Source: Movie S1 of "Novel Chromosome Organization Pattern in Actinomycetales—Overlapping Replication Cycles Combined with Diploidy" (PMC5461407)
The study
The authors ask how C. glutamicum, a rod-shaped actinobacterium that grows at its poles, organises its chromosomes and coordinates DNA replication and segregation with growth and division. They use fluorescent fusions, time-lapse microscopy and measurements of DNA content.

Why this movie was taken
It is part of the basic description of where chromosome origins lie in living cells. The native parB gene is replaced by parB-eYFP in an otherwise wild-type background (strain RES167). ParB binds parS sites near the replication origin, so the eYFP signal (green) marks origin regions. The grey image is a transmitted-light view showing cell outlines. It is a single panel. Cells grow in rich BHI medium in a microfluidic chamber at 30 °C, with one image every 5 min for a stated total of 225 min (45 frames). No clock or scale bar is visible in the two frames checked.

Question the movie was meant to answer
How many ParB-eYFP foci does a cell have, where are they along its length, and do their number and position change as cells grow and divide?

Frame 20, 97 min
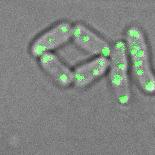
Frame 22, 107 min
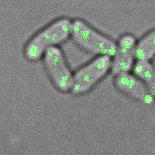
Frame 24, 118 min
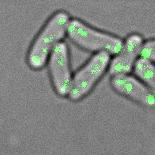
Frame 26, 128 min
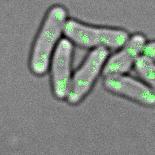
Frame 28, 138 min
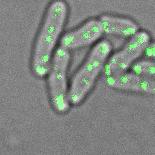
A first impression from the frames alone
In both pairs, the daughter that inherited the older pole divided 10–15 min after its sister. The four cells are born in the same 5-min interval. Tracing poles back to 31–36 min, the left daughter of each pair carries its mother's older pole and the right daughter carries the pole made at 31–36 min. The right daughters divide at 133–138 and 138–143 min, and both left daughters divide at 148–153 min. The order is therefore the same in both families, and inherited pole age could bias cycle length. Pole-age differences in growth are established in other polar-growing actinobacteria; here the link is inferred from only two pairs. The notes gave the times but did not compare them by pole age. Position is confounded with pole age, because the slower daughters also lie at the free outer edge.

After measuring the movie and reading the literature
Later splitting does not follow older cell ends
In two neighbouring pairs of sister bacteria the one with the older cell end did split 10–15 minutes later, but in none of eleven other pairs did this happen (six ties, five the other way), so a link to cell-end age is not supported.

First, what is missing: septum closure cannot be seen in this movie, colony position could not be controlled, and pairs are few and related. The cause of either lag is therefore untested.

The reader's timing is right in both named pairs. Two left-hand mothers snap between frames 18 and 19; their right-hand daughters snap at frames 28 and 29, both left-hand daughters at frame 31. Followed back to frames 7-8, the left daughters do carry the older pole. The lags are 15 and 10 min, each uncertain by one frame.

The pole-age reading does not survive wider counting. I scored every other pair whose poles and divisions stayed in view. In Movie S1, six of seven divided in the same frame and one went the other way by four frames. In Movie S2, a DnaN-mCherry strain, the older-pole sister was earlier in all four, though one lag is a single frame and one sister is cut by the image edge. Altogether the older-pole sister was later in 2 of 13 pairs, tied in 6, earlier in 5 (sign test p = 0.45). One further edge-cropped Movie S2 pair, left out, leaned one frame towards the claim.

The two lags also look unlike. The upper older-pole cell elongated as fast as its sister but separated at 82 rather than 65 px, then split off-centre into about 57 and 34 px. The lower one separated at its sister's length; it may have grown more slowly, but that difference is within measurement error.

What is recorded is the snap that throws sisters apart, a fast mechanical break after septation in this species. Four cells snap at frame 31 and four at frame 38, so contact may help set the moment. That is inference; shared birth times would give the same.

Birth length is only a partial explanation. In three fully visible pairs with very unequal sisters the longer divided first, and it was the older-pole cell, but the pooled correlation is not significant (p = 0.14), and in the named upper pair the longer cell was later. Among nine near-equal pairs the tally is two later, one earlier, six ties, so a weak effect remains possible.

Variable septum position and near-adder size control in C. glutamicum are published. Mycobacterial old-pole daughters are larger and faster growing. In the parts read, the source paper does not compare sister timing by pole age; it finds no old/new pole bias in origin timing.

Conclusion: a real timing difference in two pairs, with no supported link to pole age.

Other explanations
1. Older-pole inheritance lengthens the cycle (the reader's reading), about 6%. For: 2 of 13 pairs. Against: 0 of 11 others; UL grew no slower than UR (difference -0.02 per h, 95% -0.16 to 0.13). Not excluded as a weak effect.
2. Delay between septum closure and snap through contacts (one possible source of the variation), about 25%. For: UL and LL touch and snap in the same interval as both R-lower daughters. Against: closure unseen; cells of common birth time would share frames anyway. Clustering was not tested statistically.
3. Late or off-centre septum in UL (another possible source), about 35%. For: length at separation and unequal daughters. Against: covers one pair only; septum timing unseen.
4. Slower elongation of LL, about 10%. For: fitted rate. Against: difference within error and small over the common frames; its upper pole lies against a neighbour.
5. Free-edge position, about 10%. For: UL and LL are outer cells. No position-controlled test was possible with these few cells.
6. Artefact, about 3%. Against: no repeated frames in the difference series, poles traceable frame to frame.
Items 2-4 are sub-causes within the main explanation and overlap.

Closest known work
Nearest: PMC8594916 (opened, passages), C. glutamicum, pole-resolved growth in expanding colonies. Same organism and assay; the old pole labels more, septum position varies, size control is near-adder, V-snap adds length. Differs: the passages read do not compare sister timing by pole age.
PMC3566199 (opened, passages): C. glutamicum off-centre septa and unequal daughters; no pole-age timing in passages read.
PMC4999543 (opened, passages): fast (about 10 ms) mechanical snapping after septation in C. glutamicum.
PMC10793411 (opened, searched): C. glutamicum size control; sister added sizes R about 0.17; no pole age found.
PMC5871693 (opened, passages): mycobacterial review; the old-pole sister is larger and faster growing, opposite to the claim.
PMC3397429 (Aldridge 2012): not in the open collection.
Left as new: nothing established; only an untested question about pole age and separation time.

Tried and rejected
Septum detection before snapping failed on known dividers, so is not evidence. A slower-growth explanation for LL was tested with reading error and common frames and is not established. The pooled size-timing correlation is not significant. The Movie S2 A-low pair is downgraded: the younger-pole cell shows no split up to f34, but its left end leaves the frame from about f30. The R-right family in Movie S1 and the B-low pair in Movie S2 were not counted because cells leave the frame; in the latter, by eye, the younger-pole cell divided one frame earlier (f27 v f28), which would count for the claim within resolution. Movie S2 pairs descend from one sister pair and focus changes there. Birth lengths in a check are single endpoint readings, roughly +/- 3 px. Pairs are not independent, so the sign tests are only a guide.

